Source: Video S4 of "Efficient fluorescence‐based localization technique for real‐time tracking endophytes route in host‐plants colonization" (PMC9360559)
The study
The authors transform Bacillus strains used as biological control agents with fluorescent-protein plasmids, inoculate Arabidopsis and sweet sorghum seeds with them, and look for the bacteria in the seedlings by fluorescence microscopy and PCR.

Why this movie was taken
It is a live view of a 7-day-old sweet sorghum (Topper 76-6) root, grown on half-strength MS medium from seed soaked in PSL (Bacillus amyloliquefaciens) carrying pBSU101/eGFP. Green is the GFP (FITC) channel of a Keyence epifluorescence microscope, meant to report eGFP-expressing bacteria; the plant carries no marker of its own. Single panel, not optically sectioned, so out-of-focus light is included. It was recorded with an iPhone from the computer monitor, so a mouse cursor can appear. Frame interval and scale are not given.

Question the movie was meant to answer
Where in the root is green signal found, and does any of it change position over time?

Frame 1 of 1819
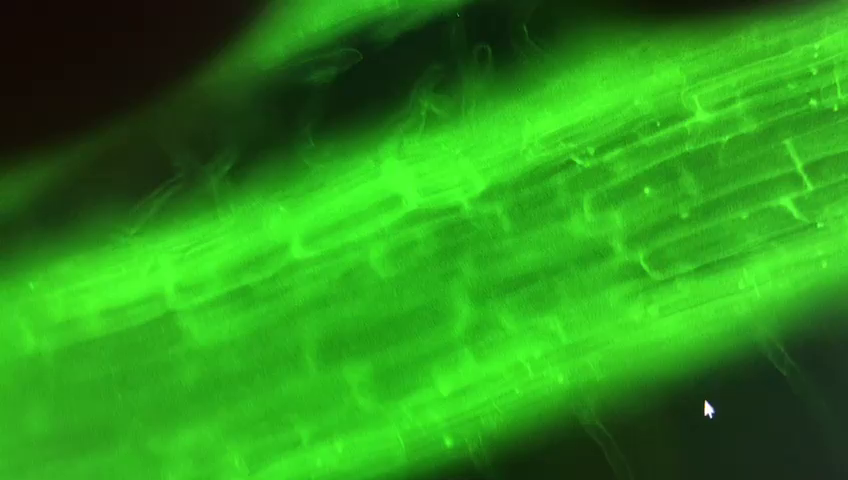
A week-old sorghum root takes up water and minerals through its epidermis, some of whose cells grow out as root hairs, and passes them inward through cortical cells to the vascular core. Between neighbouring cells lies the apoplast, the walls and the air- or fluid-filled spaces that endophytes commonly use as a route inward. Bacillus amyloliquefaciens is a motile rod a few micrometres long that, in other work, gathers on roots in response to exuded sugars and organic acids and forms biofilm there. Carried in on the soaked seed, eGFP-expressing bacteria should appear as small, separate bodies, and the movie asks where they sit and whether they move.

At the start, the root shows long files of mature, elongated cells, with thin-walled hairs extending from both flanks and a second root or branch alongside. Signal follows the side and end walls, is strongest along the flanks where tissue overlaps in depth, and hazes the cell interiors. That pattern probably includes much wall autofluorescence, since grass walls are rich in ferulic acid, along with out-of-focus light. A few bright specks near walls and within cell outlines are better candidates for bacteria or small clusters, but plant granules could look the same. One frame cannot show motility.

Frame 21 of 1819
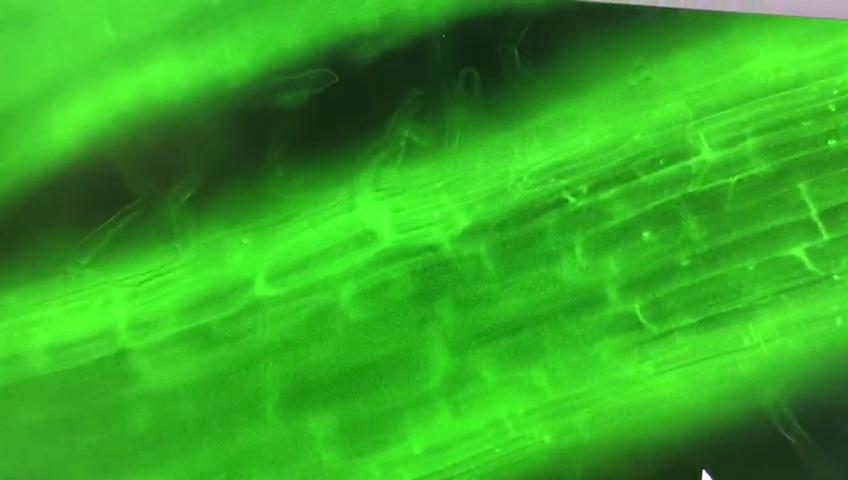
The root tissue holds steady over this short interval. Its walls, end-wall junctions and hairs shift together as the phone moves, so the shift is not growth or bacterial transport. The second root or branch now shows a broad, blurred glow, because an object, probably a finger, that had been covering the view has moved away, not because bacteria spread there. So diffuse a glow, out of focus, cannot separate eGFP from the plant's own fluorescence.

The bright speck within a cell outline in the middle of the root is the more useful test, and it keeps its place relative to the neighbouring end walls, with no clear swimming path. If it is a bacterium or small cluster, it is probably attached or confined, as Bacillus often is on roots once it stops swimming and makes matrix. A fixed plant granule would behave the same way, and so brief a view cannot rule out slow or intermittent motility.

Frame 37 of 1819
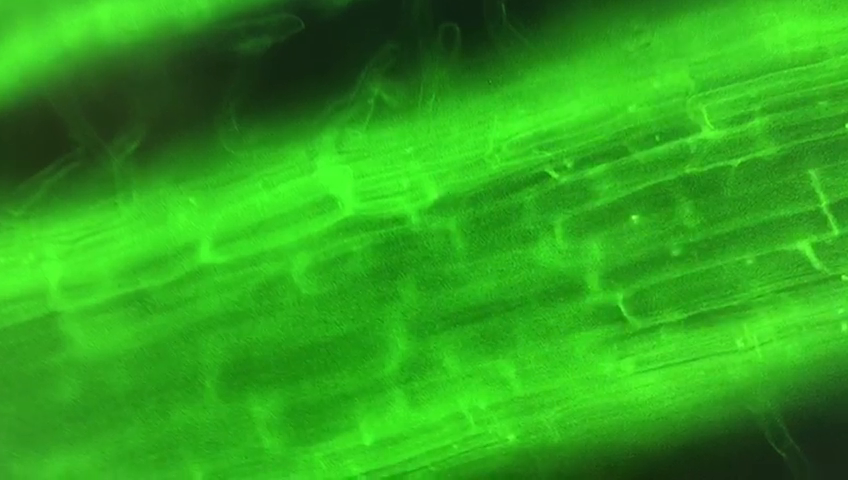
The root tissue shows no change I can attribute to biology. Its hairs, end walls and specks spread apart together by roughly a tenth as the phone moves closer, so the cells are not elongating and nothing is being carried along the root. Allowing for that, the bright speck inside the mid-root cell outline keeps its spacing from the cell's end wall, from a fainter neighbouring speck and from the specks by the upper side wall. Several candidates holding position together fits attached or trapped bodies better than swimmers, though plant granules remain equally possible and the interval is very short.

The root hairs add a clue: most show two thin wall lines around a dim interior, with no body moving along them. That pattern suits wall autofluorescence, and the uninoculated plant would probably show it too. The exceptions are a small bright body on one short hair and a broader faint shape beside a larger one, neither of which travels. Hairs are a reported entry site for endophytes, but no entry is visible here.

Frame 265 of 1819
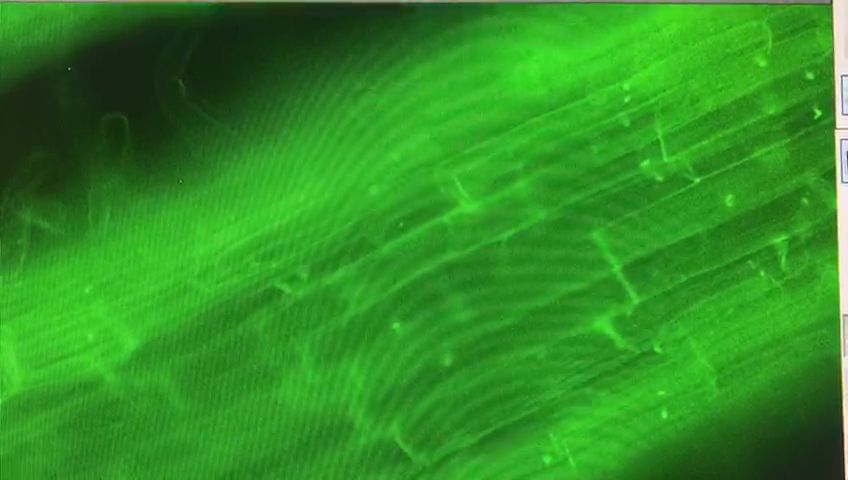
Most of the root's candidate bacteria stay in place, but one moves. The view has panned along the root and tilted; once that is allowed for, the mid-root speck holds still against the end walls, while its fainter neighbour in the next cell file has slid along that file by roughly two-thirds of its own width, toward the blurred cell ends. A body in an upper file by the bright flank shifts by a similar amount the opposite way, so a tilt or slide of the whole root does not explain both. The shifts are smooth and slow, unlike the paths of a swimming Bacillus. Organelles carried slowly in cytoplasm would fit, as would bacteria creeping in a fluid film. The curved ripples crossing the root are screen interference, not fluid flow.

The newly exposed stretch adds evidence on location: more bright bodies lie within cell outlines and near end walls, including several close to one junction. Such corners can hold apoplastic fluid and solutes, and endophytic bacteria gather in intercellular spaces in other plants, so these may be small colonies. Without optical sections, they could equally lie on the surface or be plant granules. The tiniest points deserve less weight, since similar ones appear outside the root and could be loose bacteria or camera defects.

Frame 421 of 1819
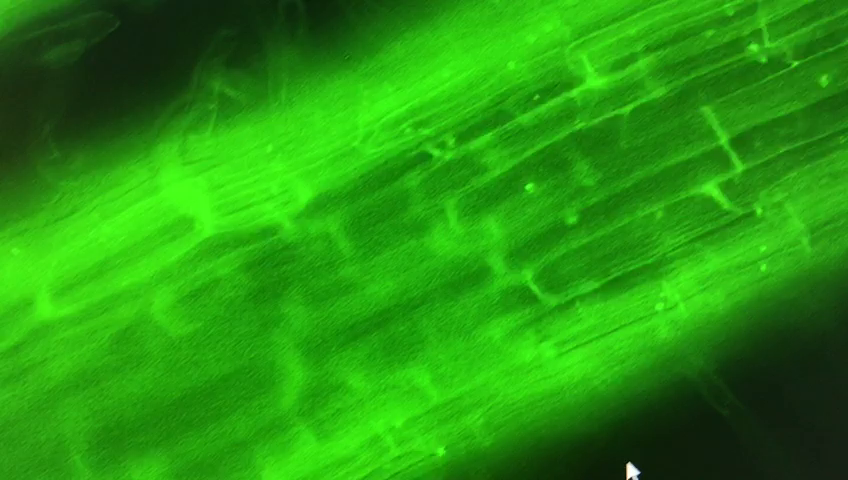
The root's candidate bacteria now shift little against the walls. As the phone pans and backs away, the mid-root speck, the nearby end walls and the paired specks along the lower flank all draw together by about the same proportion, roughly 14%. The fainter neighbour that slid along its cell file earlier has gone perhaps another third of its width the same way, near the limit of what can be measured. So most bodies behave as if attached or trapped, which fits settled bacteria and fixed plant granules alike, and the one that moves does so far too slowly for swimming. The whole field brightens with the phone's exposure, which does not mean more eGFP.

The newly exposed stretch has staggered cell ends but few distinct specks. Its signal is mostly broad and continuous with the walls, including a strong patch where side walls diverge around a cell end. This is probably overlapping, out-of-focus wall fluorescence, though a dense biofilm could blur the same way. If the specks are bacteria, their uneven spread suggests patchy colonization, but poorer focus here could hide some.

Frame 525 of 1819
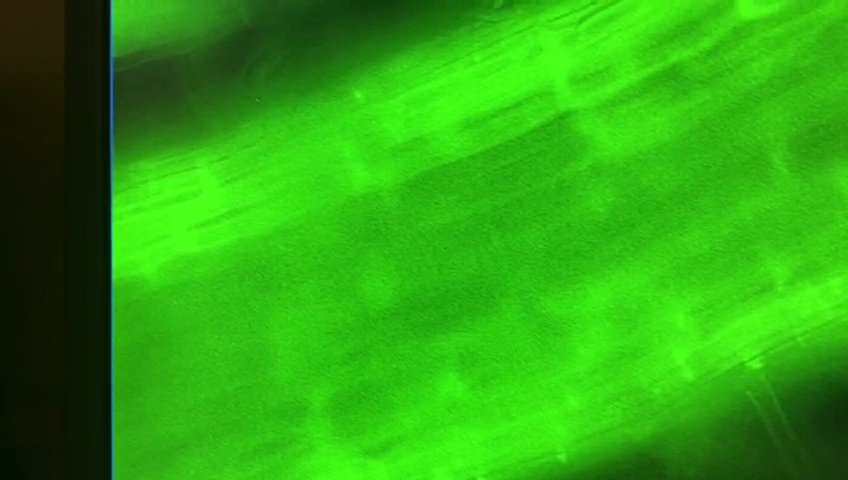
The root and its candidate bacteria show no movement of their own. The tracked mid-root speck kept its place beside the neighbouring end walls until the pan carried it out of view, so its absence is not swimming or loss of eGFP. The dark band is the edge of the monitor, not the end of the root.

In this stretch, the inner cell files lie out of focus, probably because the root curves or tilts in depth. Their end walls blur into broad patches, which look more like defocused wall junctions than colonies, although buried bacteria could blur the same way.

The flanks still carry a few sharp bodies, including a pair at the lower edge near the base of a root hair that keeps roughly the same spacing as it crosses the view. Bacteria attached to the epidermis would fit, and hair bases are reported colonization sites in other plants, but wall fragments or granules remain possible.

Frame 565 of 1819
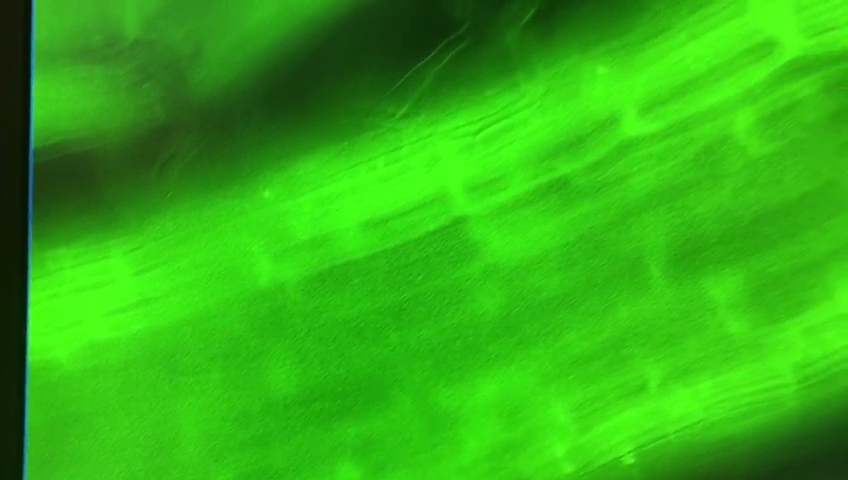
The root and its candidate bacteria again show no movement of their own. The sharp body on the upper flank, the nearest end wall and the bodies along the lower flank draw together by a similar small amount, roughly 6–8%, as the phone backs away and pans. Bodies on opposite sides of the root keeping one arrangement fits attachment to the epidermis, or fixed plant granules, rather than swimming. The brief fading midway affects the whole field along with screen banding, so eGFP did not change.

The better-focused stretch coming back into view helps with the earlier blurred patches. There, the strongest signal curves around cell ends and continues into the side walls, leaving the cell interiors dimmer. This supports defocused wall junctions as their source, probably mostly wall autofluorescence, although a bacterial film coating those walls could follow the same outline. The narrow dark streaks in the bright flank also stay fixed, and are probably grooves or gaps between surface cell files.

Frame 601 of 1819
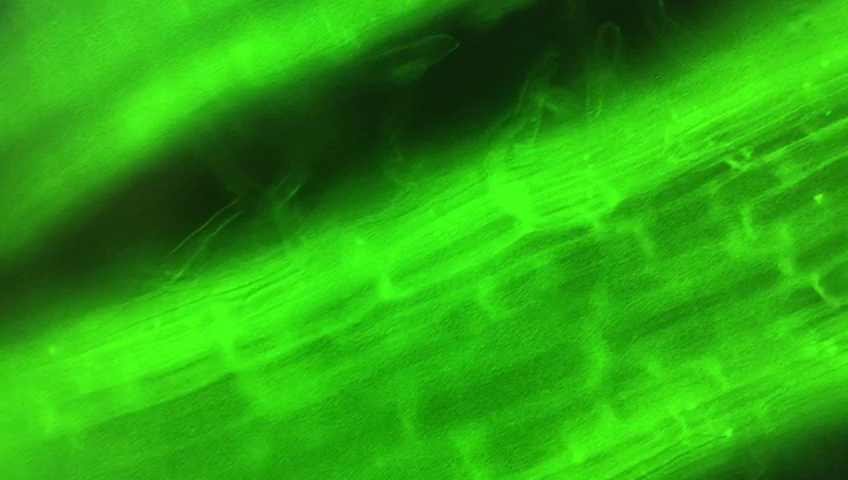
The root and its candidate bacteria show no movement of their own over this interval. As the pan returns along the root, the sharp body on the upper flank, the nearby cell end and the bright wall junction farther along draw together by about the same 8–9%, matching the phone backing away. A bright speck comes back into view within a cell outline near staggered end walls. It is probably the mid-root speck followed earlier, and its return supports the view that panning, not swimming, removed it. Attached bacteria or a fixed plant granule would both persist this way.

The returning cell ends resolve into thin, continuous outlines that join the side walls, further supporting walls as the main source of signal. The strongest patch stays at a cell end near several root-hair bases. Overlapping walls probably explain it, though a dense colony remains possible. Hairs with rounded tips also come into view, mostly outlined by faint walls around dim interiors. A broader faint shape lies beside the larger one, but it does not travel, so nothing here suggests entry.

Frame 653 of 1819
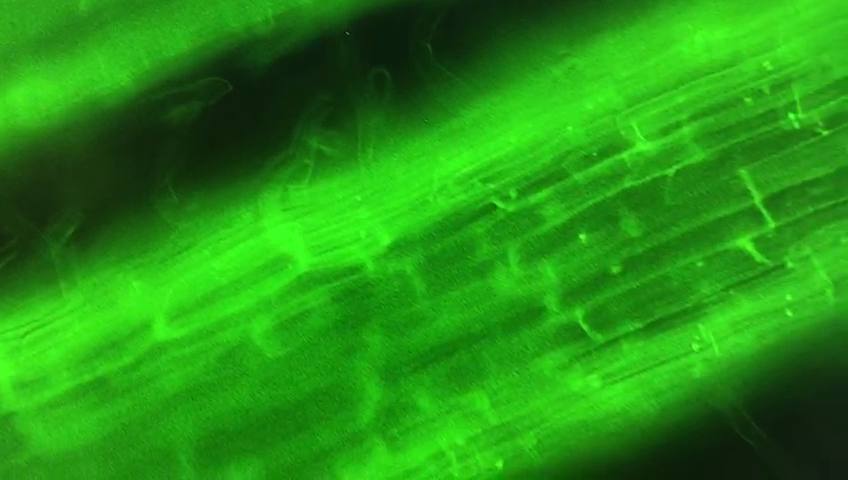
Within this interval the root's candidate bacteria show no movement of their own. As the pan continues, the mid-root speck keeps its spacing from the curved end wall, the bright wall junction and a rounded hair tip to within about 5%. Its fainter neighbour is back in view, making it more likely that this is the speck followed earlier, but the neighbour now lies about half its width nearer the blurred cell ends than when it left the view. It has therefore probably gone on creeping along its cell file while the speck stayed put. A speck held in matrix and a granule fixed in the cortex of its cell both fit the one; a slowly carried organelle, or a bacterium loosely held in fluid, fits the other.

The sharper stretch again shows bodies beside end walls, several near one junction, and others along the lower flank. They look rounded and separate from the thin walls, making them better bacterial candidates than the continuous wall signal, though shape alone does not identify eGFP. Because distinct bodies appear mainly where the walls are also sharp, my earlier suggestion of patchy colonization is weaker: focus may explain much of the unevenness.

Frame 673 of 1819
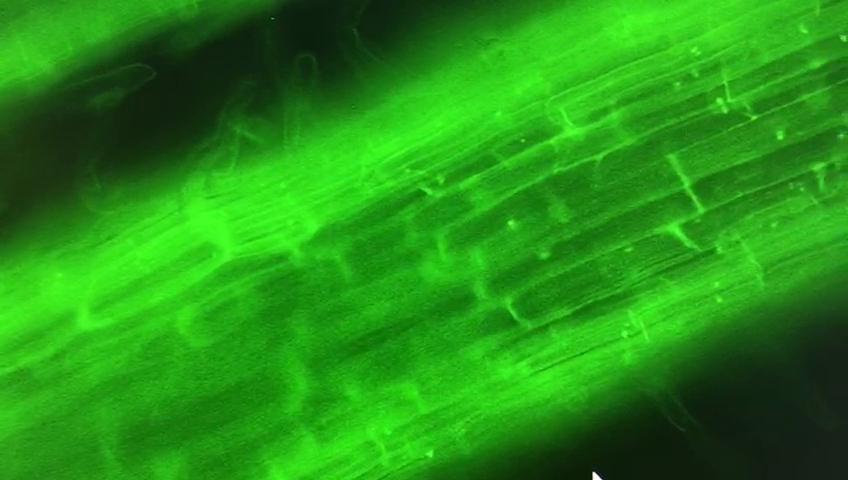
The root and its candidate bacteria again show no movement of their own. The mid-root speck, its fainter neighbour, the bodies at the upper end-wall junction, those on the lower flank and a root-hair tip between the two roots all shift by nearly the same amount. The cursor on the monitor shifts almost equally, so the phone is panning across a nearly still image. Lasting attachment would explain this, but so would fixed plant granules.

As the pan exposes more of the sharply focused stretch, more rounded bodies appear, some within cell outlines and others near cross-walls. They may be small colonies on the surface or in the apoplast, since lying within an outline does not place them inside a cell. Their presence where walls are crisp again suggests that focus explains much of the apparent patchiness.

The tiny point between the roots also travels with the image, which argues against a phone-sensor defect, though a monitor or microscope-camera defect remains possible.

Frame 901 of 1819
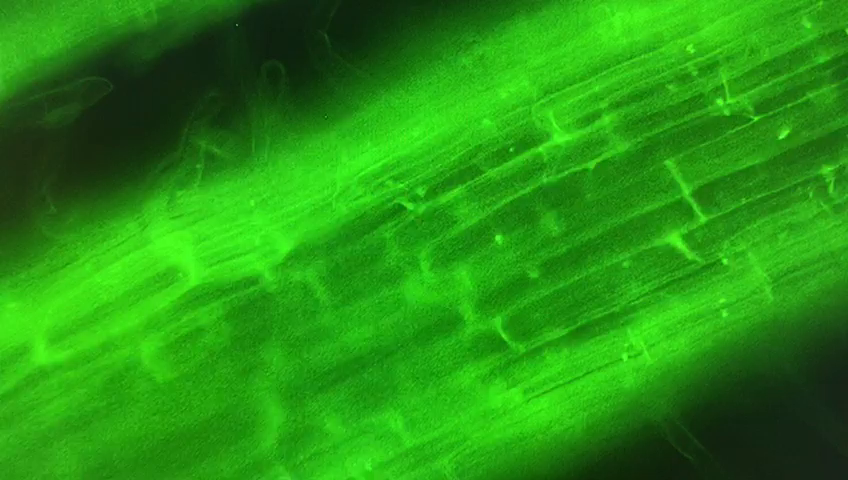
One candidate body visibly turns while most of the root's others stay put. Within a cell outline beyond the main end wall, a compact two-lobed body standing across the cell rotates by about 45° in the first hundred-odd frames, lengthens in outline, then holds its new angle; its centre hardly shifts, and the nearby walls do not turn. The fainter neighbour of the mid-root speck also creeps about half its width farther toward the blurred cell ends, a body in an upper file by the flank moves a similar distance the other way, and two bodies on the lower flank draw about a fifth closer together. The walls stay about equally sharp throughout, so slow refocusing is not a good explanation.

The turn is smooth and slow. Bacillus subtilis in other work swims at about 16 µm/s near room temperature, many body lengths each second [PMC9069135], so this is not swimming. In plant cells, myosin XI moves organelles and the nucleus along actin [PMC13680970], so organelles carried in living cytoplasm are probably the simplest reading. Bacteria drifting or pivoting in a fluid-filled space could also do this.

The mid-root speck keeps its place. It, the hair tips on the far flank and the end walls spread apart together by about 8% as the phone moves closer, which is not growth.

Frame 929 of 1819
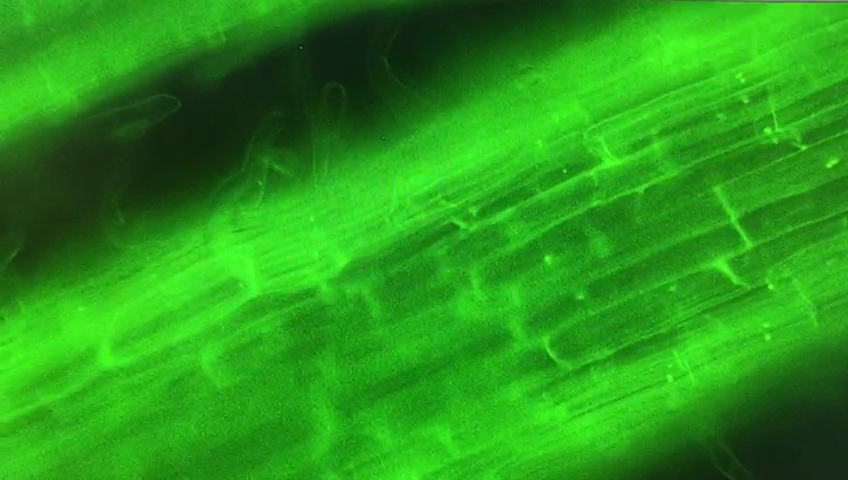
The root's candidate bacteria barely move over this short interval. The mid-root speck, surrounding end walls and hair tips shift with the phone's pan, slight rotation and roughly 3% retreat. The fainter neighbour shifts by less than a fifth of its width, about the limit of measurement. The body that turned earlier is still elongated and has tilted perhaps another 8° the same way, so its turning is slow and one-directional rather than the rapid spin expected of a cell tethered by its flagellum. The one near the lower flank remains a distinct point.

The hairs are not all empty. One short hair by the upper flank carries a small bright body that stays at about the same point along it, and a faint, broader body lies beside or within a larger hair. The small one could be bacteria on the hair surface, a plant granule or overlapping walls; the broader one is probably hair cytoplasm or a second, defocused hair. Neither travels, so neither demonstrates entry.

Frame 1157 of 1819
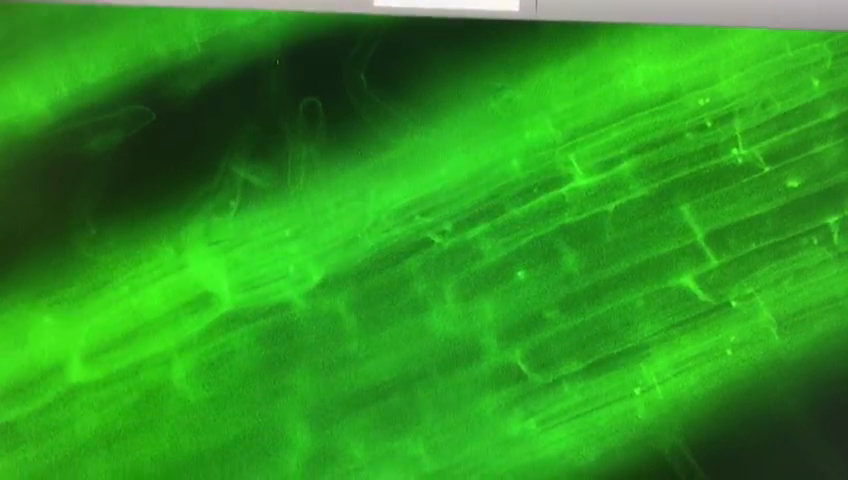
Some of the root's candidate bacteria keep moving slowly against still walls. The longer body beyond the main end wall turns by about another 35°, until it lies flat; since it first stood across the cell it has turned through nearly a right angle, always the same way. Near the upper flank, a touching pair opens into two bodies lying side by side. The mid-root speck's fainter neighbour creeps on along its cell file, by up to half its width. The speck itself, the lower-flank body beside the cell end and the end walls keep their arrangement, drawing together by about 3–4% as the phone tilts and retreats. Walls remain about equally sharp until near the end, so these changes are mostly real motion. Bodies that turn and creep independently, in separate cells, suggest organelles shifting in living cytoplasm; bacteria in fluid-filled spaces remain possible, but none swims.

The small body on the short hair keeps its place. The broader one holds its distance from the larger hair's rounded tip, with no sign of hair growth or drift along the hair. Living hair cytoplasm usually streams, so this favours my alternative of a second, defocused hair, though fine streaming would be lost here.

Another end wall with small bodies nearby comes into view, again where walls are sharp.

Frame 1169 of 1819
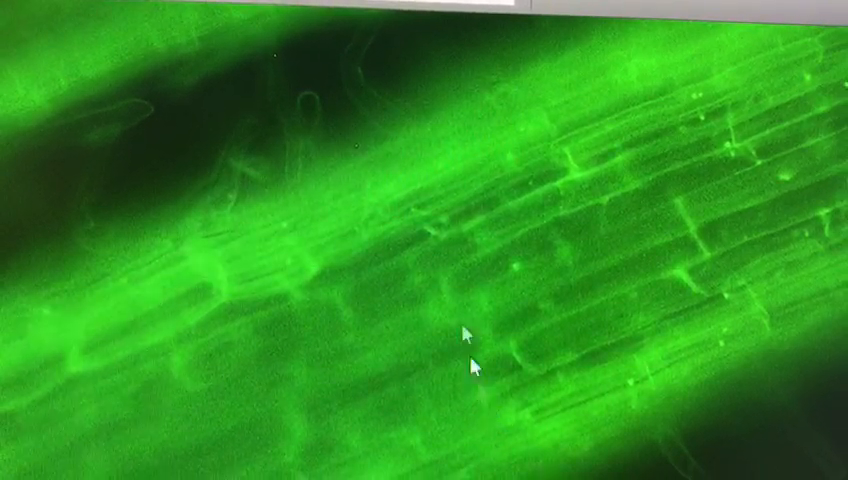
The root's candidate bacteria show no movement of their own over so short an interval. The mid-root speck, the nearby end wall, the lower-flank body, the longer body and the root-hair tips all shift by nearly the same small amount with the phone, and their spacing holds to within about 1–2%. The longer body lies flat and shows no measurable turn, as expected if its turning is slow.

The mouse cursor sweeping up across the root makes a useful contrast. It changes place relative to the cells within a few frames, so the phone would have caught a bright body crossing the root at similar on-screen speed. The computer draws the cursor, though, so it does not test whether the microscope's own live image refreshes fast enough to follow a swimming Bacillus. At the end the cursor is still moving as it passes blurred cell ends, where no distinct body can be made out.

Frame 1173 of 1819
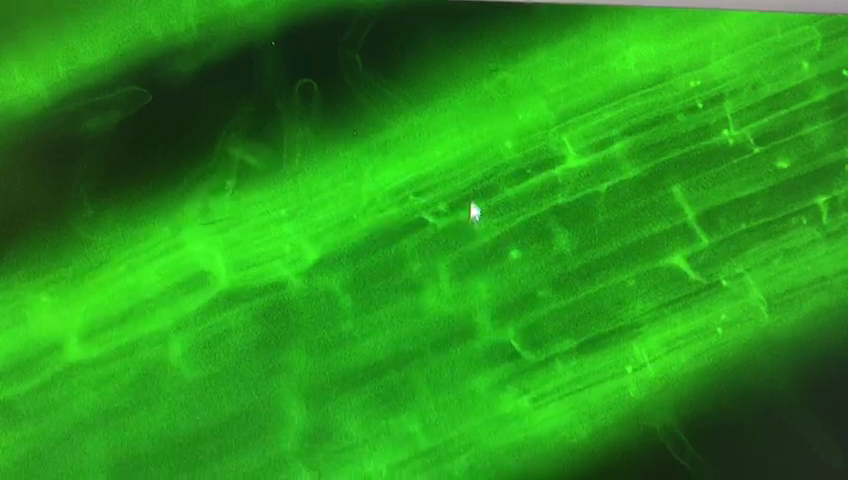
The root's candidate bacteria show no movement of their own, and an interval of only four frames is too short to show the slow turning and creeping seen earlier. The mid-root speck, its neighbouring end walls, the longer body, the lower-flank body and the root-hair tips all shift together by nearly the same small amount as the phone moves, and their spacing holds to within about 1%. The small body on the short hair and the broader one beside the larger hair travel with their hairs too, so nothing suggests streaming or entry.

The cursor has moved on across several cell files. Its doubled image while moving is a caution, since a fast, dim swimmer could likewise be split or smeared and missed. The absence of visible swimming therefore applies mainly to bright bodies, not to every single Bacillus cell.

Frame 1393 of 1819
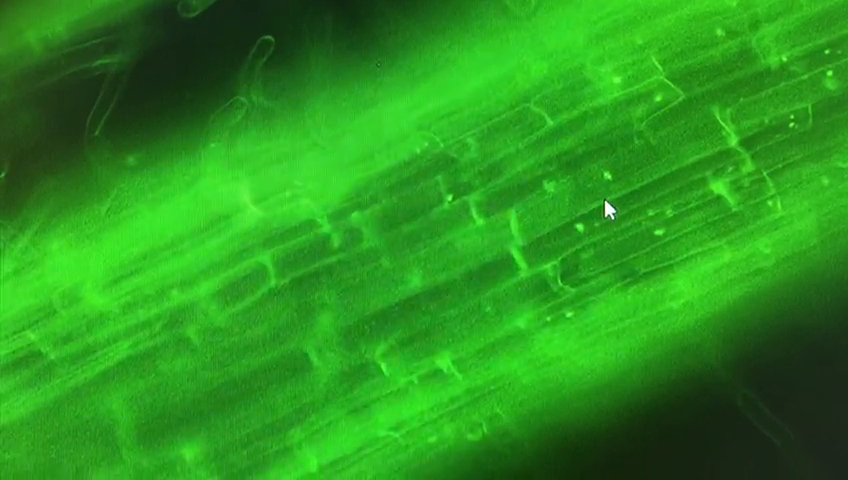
The root is not being newly colonized here: the microscope is refocused to another depth, and bodies that were out of focus become distinct. Focus first drifts off, so that by about frame 1241 the mid-root walls soften and the longer body spreads into a pale disc; it then returns at about 1265 and goes past its old setting by 1320. The cursor left on the screen keeps its place against the cells before and after, so the root itself did not slide. Blurred cell ends sharpen into narrow cross-walls joining the side walls, while the mid-root speck softens into a faint patch at its expected place. This is strong support for defocused wall junctions, rather than dense colonies, as the source of those patches, and for focus as the main cause of the apparent patchiness.

Several bright bodies now lie within nearby cell outlines, at a different depth from the mid-root speck. They keep their spacing from the curved end wall through the final frames, with no visible swimming or streaming. Attached bacteria, perhaps small colonies, would fit, but so would plant granules or nuclei; without depth measurements, surface and internal positions cannot be separated. The broader body beside the larger hair resolves into what is probably a second, overlapping hair, so it gives no evidence of bacterial entry.

